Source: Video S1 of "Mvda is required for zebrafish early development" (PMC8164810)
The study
The authors inject fertilised one-cell zebrafish embryos with a splice-blocking morpholino against mvda, which encodes an enzyme of the mevalonate pathway and is orthologous to human MVD, or with a standard control morpholino (4 ng per injection). They then examine the development of the embryos.

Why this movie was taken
It accompanies the description of gross morphology and compares live embryos at 2 days post fertilisation. Left panel, labelled control-MO: control morpholino. Right panel, labelled mvda-MO: mvda morpholino. The images look like ordinary transmitted light with no fluorescent marker; dark patches are not a stain described by the paper. Both panels show the head end, at left, and the front part of the body. The caption, shared with Video S2, mentions heartbeat and circulation in the caudal vein; the tail is not in view here, so this file probably covers the heartbeat part. Frame interval, playback speed and scale are not given.

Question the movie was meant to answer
How do heartbeat and blood circulation compare between control and mvda-morpholino embryos at this stage?

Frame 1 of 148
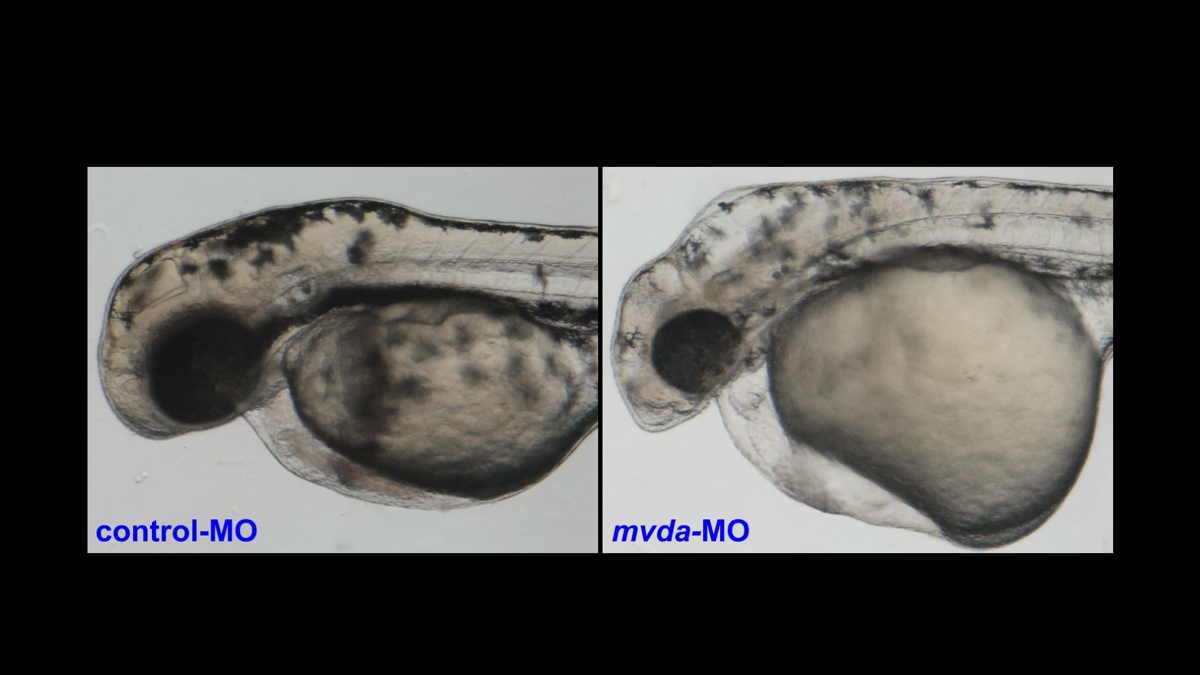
Two zebrafish embryos, two days after fertilisation, lie with the heart between the lower head and the yolk. At this age the heart is a two-chambered tube: venous blood crosses the yolk surface in the common cardinal veins, enters the atrium, and is pumped by the ventricle into the aortic arches. Mvda makes isopentenyl diphosphate, the building block for cholesterol, ubiquinone and the prenyl anchors of Rho-family GTPases. Other zebrafish work ties this pathway's prenylation branch to heart-precursor migration and vessel stability, so the knockdown asks whether pump and circulation still work without normal supply.

The control has a large pigmented eye, melanophores spread over head and yolk, and a faint reddish tint along the lower front of the yolk, probably blood pooled near the heart's inflow. The mvda morphant has a smaller head and eye, few melanophores on a bulkier yolk, and a swollen, clear pericardial space, consistent with oedema. A small, pale outline behind the head is probably its heart, with no obvious red blood around it. Its eye is pigmented and otoliths have formed, so development has not simply stopped; delay, poor yolk use or morpholino toxicity could contribute. One still frame cannot show whether either heart beats.

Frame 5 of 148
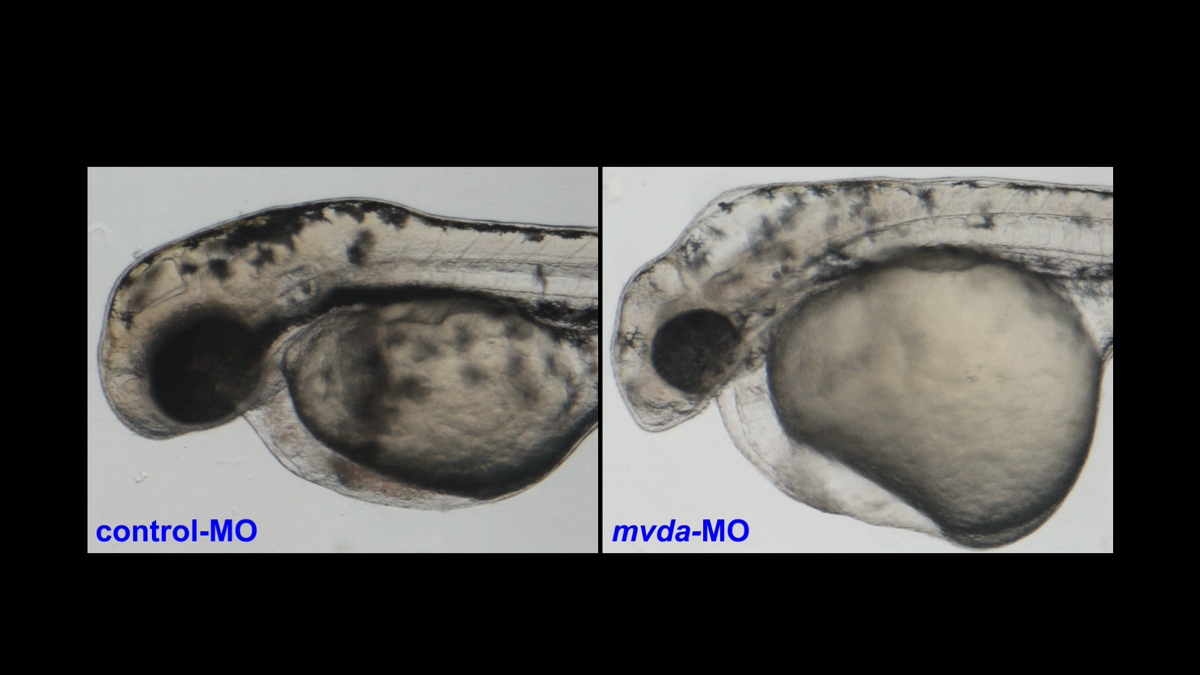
The control heart is beating and moving blood through its chambers. It starts with a small ring below the head and reddish tint between that ring and the yolk, then erythrocytes load the whole length of the heart, and finally the tint concentrates beneath the head while the yolk-side stretch pales. This fits an atrium near the yolk that fills and then empties into a ventricle nearer the head, although the chamber walls are faint and part of a beat may fall between frames. The tint at the yolk margin persists, as expected if venous return keeps supplying the inflow.

The mvda morphant's heart is also beating, and strongly. A large rounded chamber below the head shrinks to a tight, thick-walled ring as the wall on the yolk side moves outward toward the pericardium; a moment later that wall runs in a long smooth line up to the head. The likeliest reading is a filled ventricle contracting while the atrium fills. No red tint passes through either chamber, so the beat is not visibly moving many erythrocytes: few circulating erythrocytes, cells held up elsewhere or a weak pump could each explain this. The swollen pericardium does not change, consistent with oedema that was already established.

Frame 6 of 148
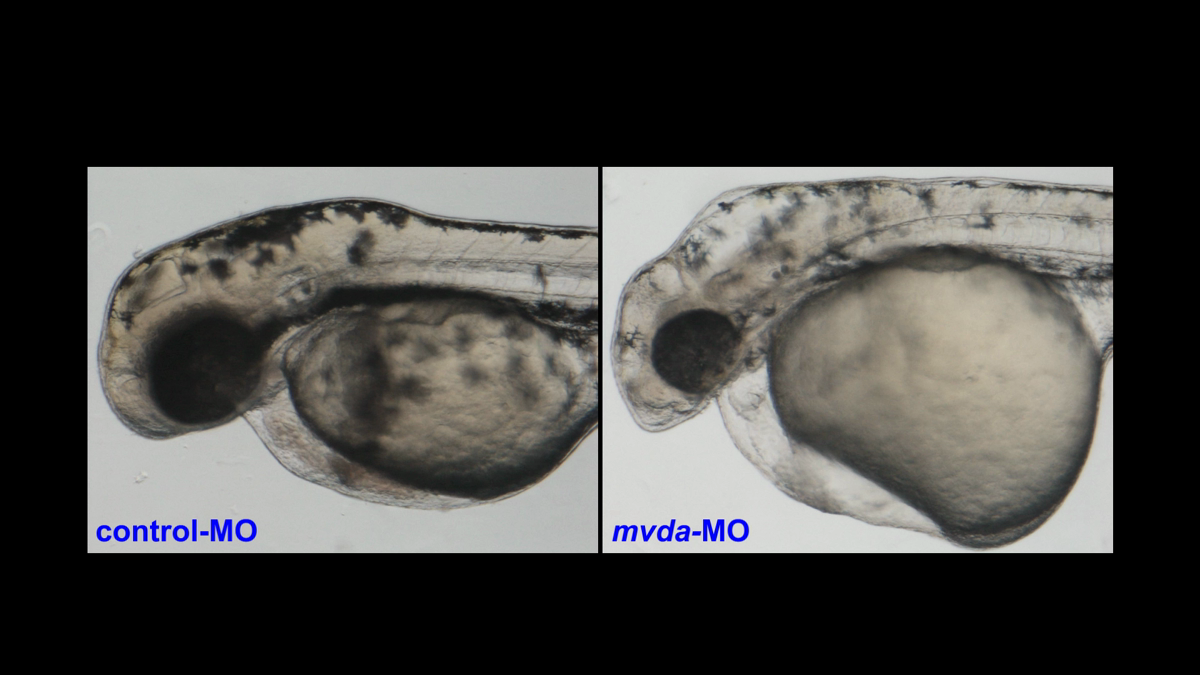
The mvda morphant's ventricle fills within this single frame interval, probably because the atrium has just contracted. The long wall that ran almost parallel to the pericardium, enclosing a wide yolk-side chamber, pulls inward and leaves clear fluid between itself and the pericardium, while the part just below the head swells into a large, rounded outline. One chamber narrows as the other widens, and the eye, yolk and pericardial wall stay in place, so this is heart muscle moving fluid between chambers rather than body movement.

Toward the yolk, the heart remains a long, pale, stretched tube. Oedema may be holding it taut, or looping may be incomplete; a side view cannot separate these. No reddish tint moves with the contraction, so a motionless heart cannot explain the absence of visible blood. Few erythrocytes, cells held up elsewhere or inefficient pumping remain possible.

The control also moves blood here: tint that was gathered beneath the head spreads back along the heart toward the yolk, probably as its atrium refills, and the yolk-margin blood becomes slightly paler.

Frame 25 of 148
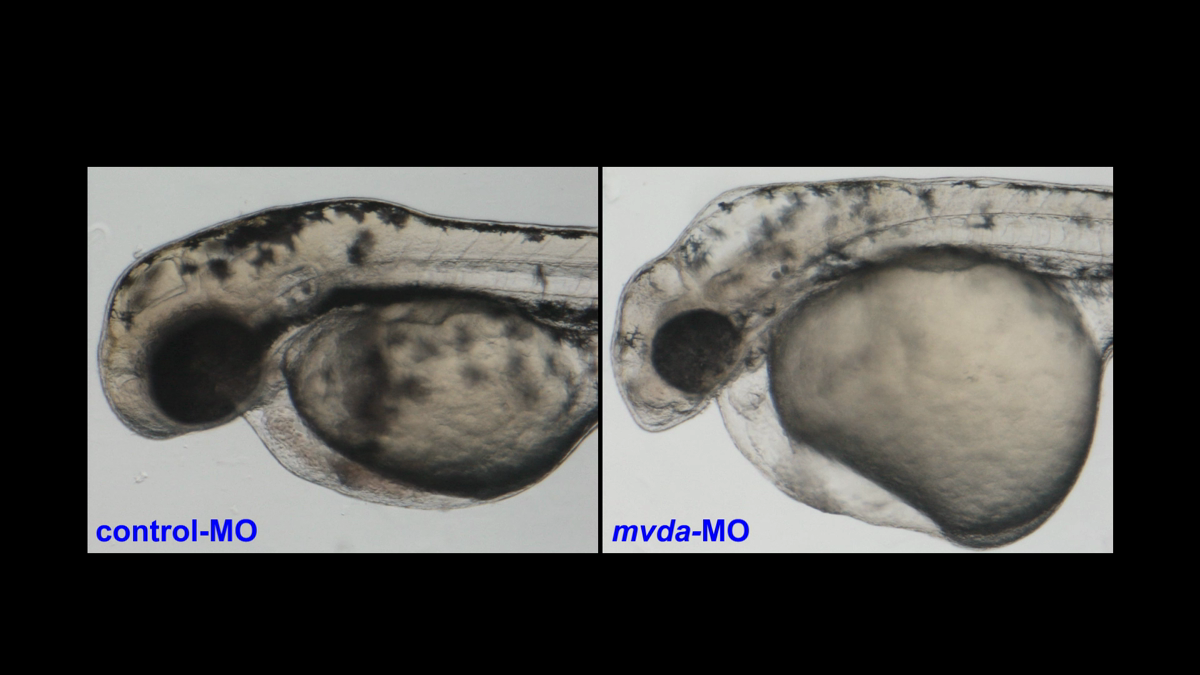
The mvda morphant's heart beats repeatedly and steadily. Its ventricle starts as a large rounded chamber, tightens to a small ring as the yolk-side wall stretches out along the pericardium, and rounds up again when that wall draws in. This loop runs about six times before the end of the interval, and the filled state returns at every third newly recorded image, occasionally every second. The opposite, regular changes of the two regions point to a yolk-side atrium and a head-side ventricle contracting alternately, so conduction between them is probably preserved.

No reddish load passes through these chambers, and no moving cells can be made out in the trunk below the notochord or over the yolk. In the control the same trunk vessels flicker with passing blood, as does the yolk surface near the inflow, while its heart fills with grainy erythrocytes and clears to a pale ring several times. The morphant therefore lacks visible circulation along the front of the body as well as in the heart. Scarce blood cells, cells held elsewhere and poor forward output all remain open. The pericardium stays swollen. Each beat covers only a few images and the frame interval is unknown, so heart rates cannot be compared.

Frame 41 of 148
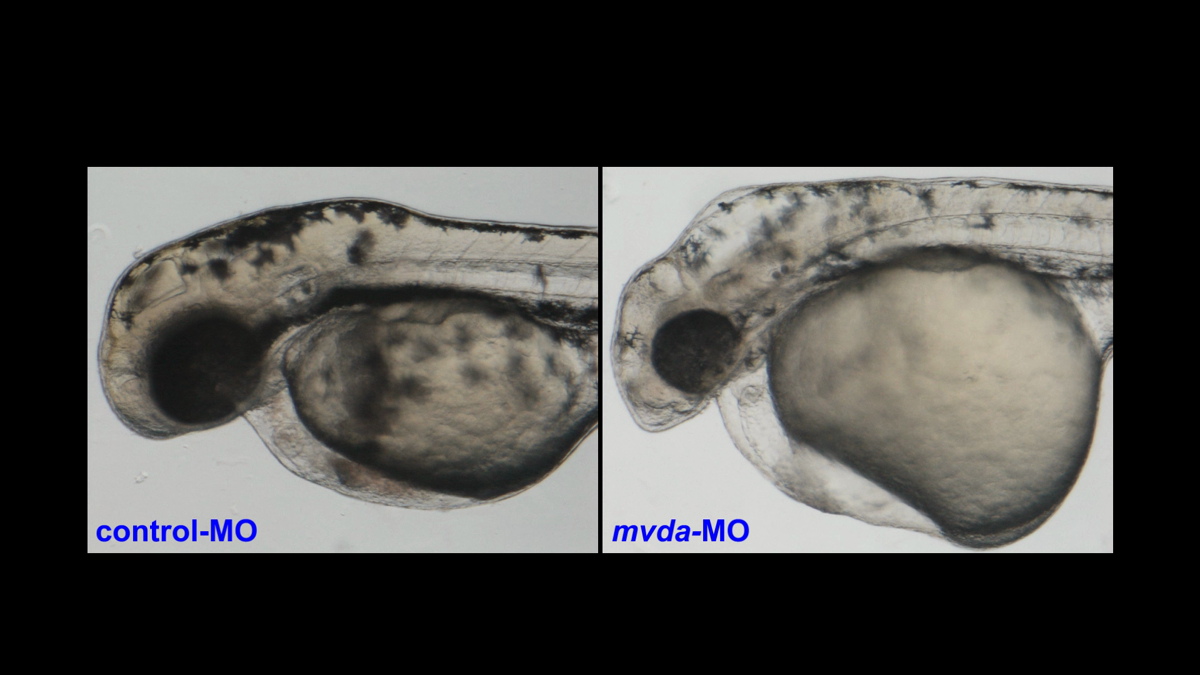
The control heart repeatedly fills, passes blood from chamber to chamber and ejects it. Erythrocytes load the whole heart; at other moments they form a compact patch beneath the head while the yolk-side stretch pales, or the head end clears to a small pale ring while tint lies between that ring and the yolk. The likeliest readings are an emptied atrium with a filled ventricle, and a contracted ventricle with a refilling atrium. Loaded and cleared states alternate at least three times. The beat is fast relative to the recording, so the order within one beat is not resolved. The dense wedge of blood at the yolk margin never disappears, but its darkness and tint fluctuate, as expected where venous blood keeps flowing into the atrium.

The mvda morphant's ventricle fills and contracts about four more times in the same steady loop, from rounded chamber to tight ring to long extended wall and back. No comparable red bolus crosses it. The contrast between the embryos therefore lies in visible blood transport rather than the presence of a beat, and scarce erythrocytes, upstream retention and poor output remain possible causes.

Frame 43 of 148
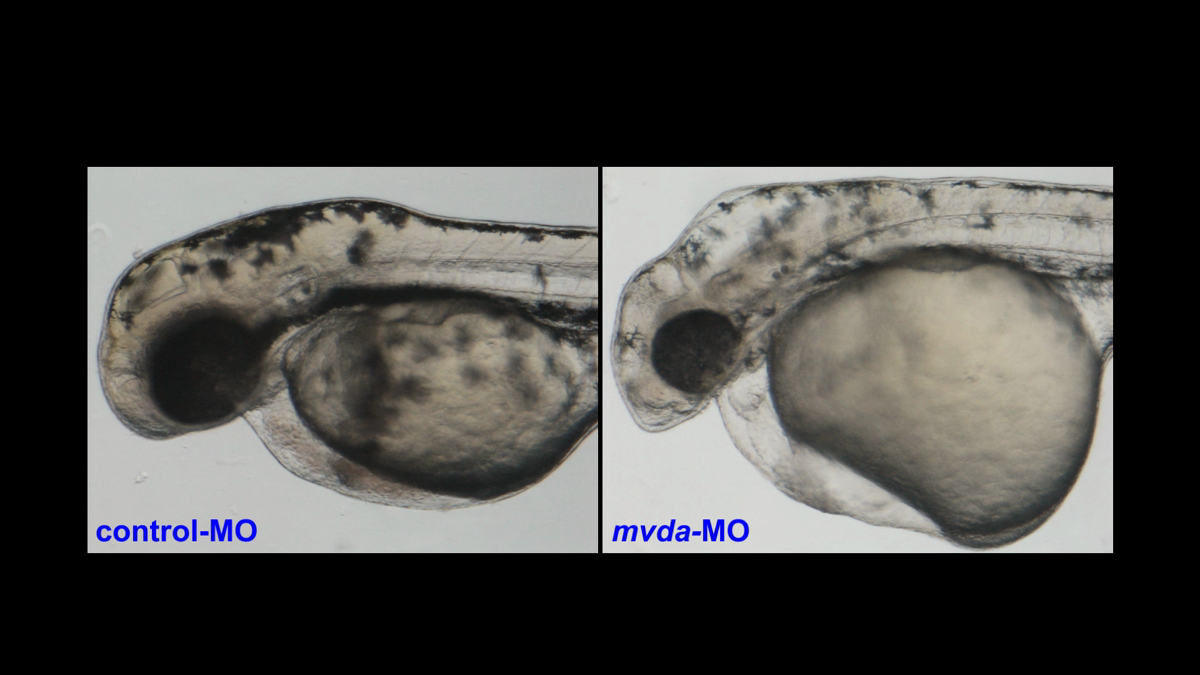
The mvda morphant's heart goes through part of another beat within two frames. The long wall that lay along the pericardium toward the yolk draws away from it, while the small ring at the head end gives way to a broader, rounded chamber below the head. This repeats the opposite changes seen earlier and again fits a yolk-side atrium emptying into a ventricle that fills. The pericardial wall, eye and yolk hold still, so the myocardium itself is moving. The rounded chamber stays pale and clear: if it is filling, it is probably filling with fluid that carries few erythrocytes, though weak inflow or overlapping chambers could look similar.

The control heart reloads with blood over the same moment. Its head end had cleared to a small pale ring; now grainy erythrocytes occupy it and the stretch toward the yolk, while the blood wedge at the yolk margin pales slightly. Blood has probably left the inflow end for the chambers, so the same step that fills the morphant's ventricle with clear fluid fills the control heart with cells.

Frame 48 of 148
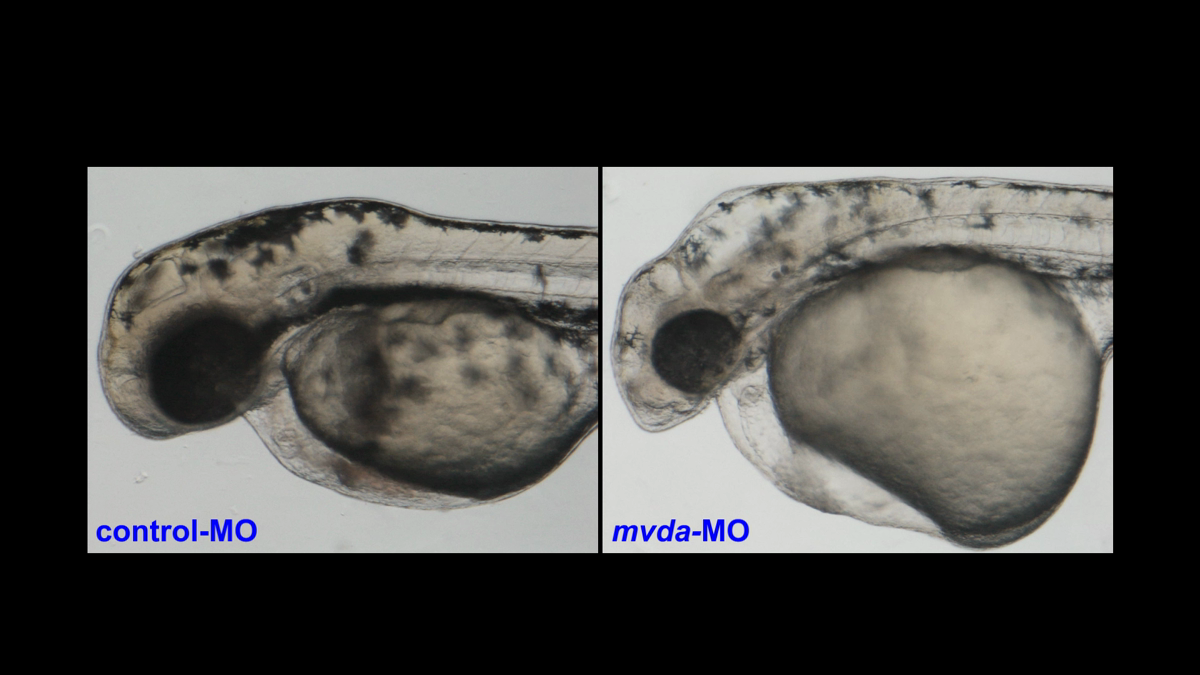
The control heart passes a blood load forward and then ejects it. Erythrocytes first lie spread along the heart, then form a compact patch beneath the head while the yolk-side stretch turns pale, probably a filled ventricle after atrial emptying. Blood spreads along the heart again and grainy cells load the chamber below the head, before that region clears to a small pale ring between one image and the next. The loaded chamber appears twice only because the recording holds one image, so these frames do not show that filling lasts longer than ejection. The wedge of blood at the yolk margin remains through these changes, so venous return appears to keep the inflow stocked even when the ventricle clears.

The mvda morphant's heart completes a full beat and starts the next. Its rounded ventricle tightens to a ring, the long wall extends along the pericardium as if the atrium is full, the ventricle rounds up again, and it ends as a ring. The chambers are thus still alternating, and the moving heart stays pale throughout, so beating still does not carry a visible erythrocyte load.

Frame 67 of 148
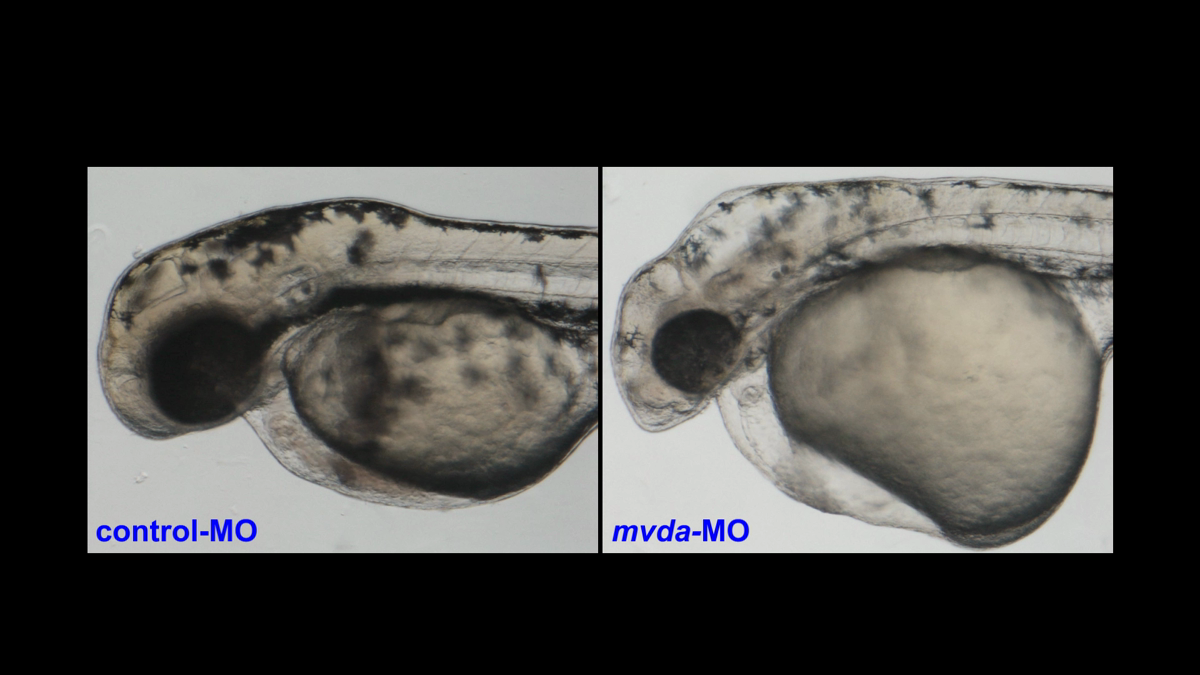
The control heart keeps filling with erythrocytes and ejecting them, with no sign of the rhythm failing. Grainy cells occupy the chamber below the head and clear to pale walls around a small ring at least three times after the start of the interval. In between, the blood also gathers as a blurred, compact patch near the head while the yolk-side stretch pales. That patch is probably a ventricle filled by the atrium rather than blood left over after ejection, because the head end is then at its darkest. The wedge at the yolk margin remains, so each refill still has a supply, and blood keeps flickering through the trunk vessels below the notochord.

The mvda morphant's ventricle rounds up and tightens about five times at the same steady spacing, yet stays pale, and its trunk shows no moving blood. Its pericardial swelling neither grows nor subsides, and no blood visibly accumulates near the inflow, which gives no support to cells being held just upstream of the heart.

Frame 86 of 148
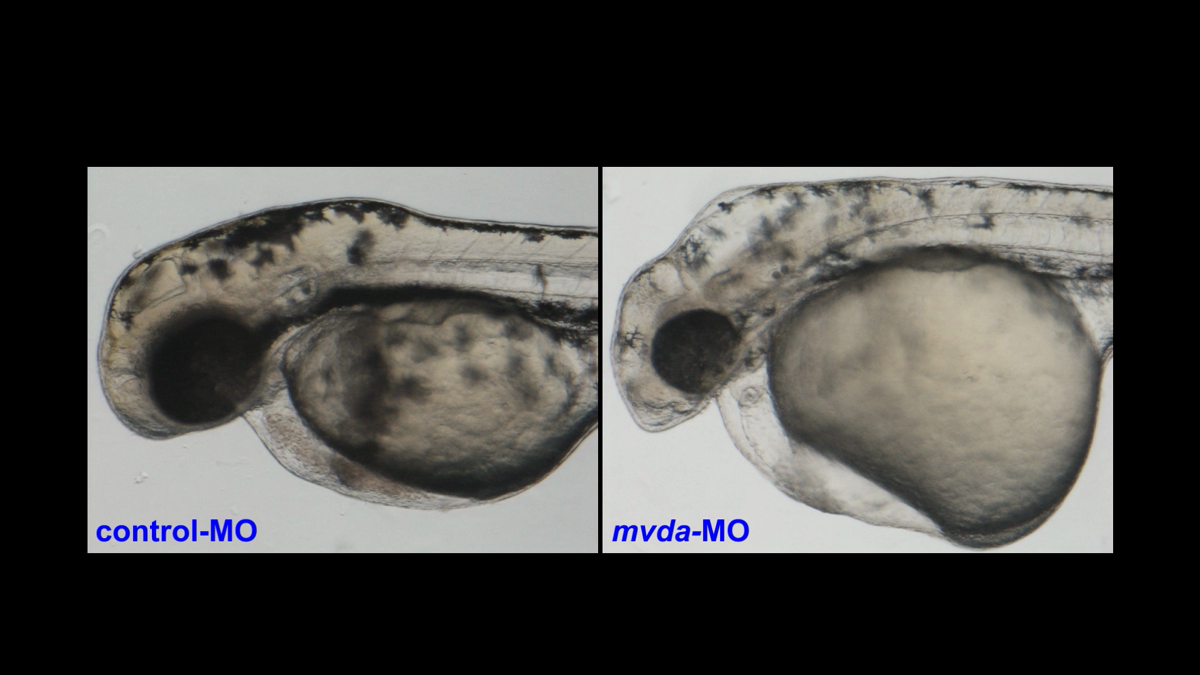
The mvda morphant's heart completes at least four beats. The ventricle closes to a small ring, the long yolk-side wall reaches along the pericardium toward the head as if the atrium is full, and the head-end chamber then opens into a large rounded outline as that wall draws in. The ring does not hold longest: the three states recur in turn, and the ring returns after each filling. Once, early in the interval, two ring states occur without the rounded filled state between them. This falls beside a held image, so a lost image is likelier than a missed beat. The chamber stays pale even when widest, so few erythrocytes seem to enter.

The control heart alternates between a grainy load along its length, a pale head end with a small ring, and a compact patch near the head, while the yolk-margin wedge remains. Its chambers are still receiving and moving blood, so the difference in visible blood load persists even though both hearts contract rhythmically.

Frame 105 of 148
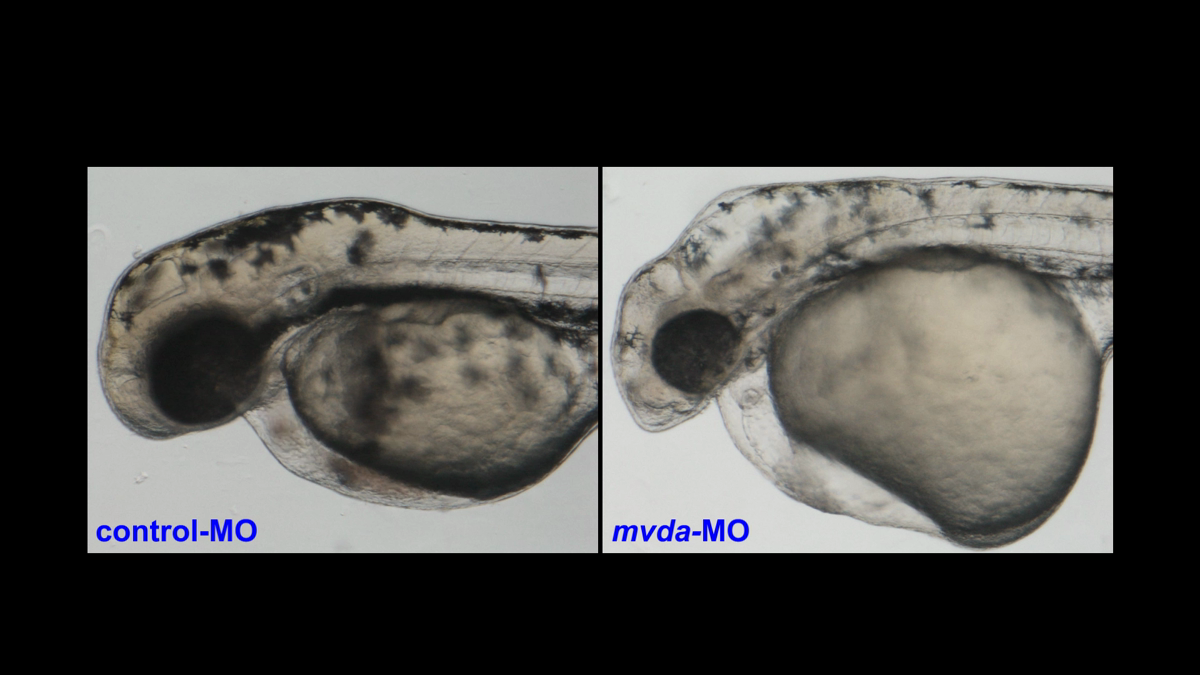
The control heart goes through several rounds of filling and ejection, and its inflow loads mainly while the atrium is empty. The head end clears to a small pale ring repeatedly, each time followed by a grainy load along the heart. At other moments, including the last, the blood forms a blurred compact patch beneath the head with the yolk-side stretch pale, probably a full ventricle just after atrial contraction. The blood wedge at the yolk margin tends to be reddest when that yolk-side stretch is pale. This fits venous blood backing up behind a contracted atrium and entering it as it relaxes. The control fills and clears almost between one image and the next, so the number of images per phase says nothing about its duration.

The mvda morphant's ventricle begins and ends as a small ring and rounds up about five times in between, so its beat continues at the same spacing. It remains pale, with no comparable erythrocyte reservoir at its inflow and no change in the pericardial swelling. Few circulating erythrocytes or poor venous return from elsewhere in the body remain possible explanations.

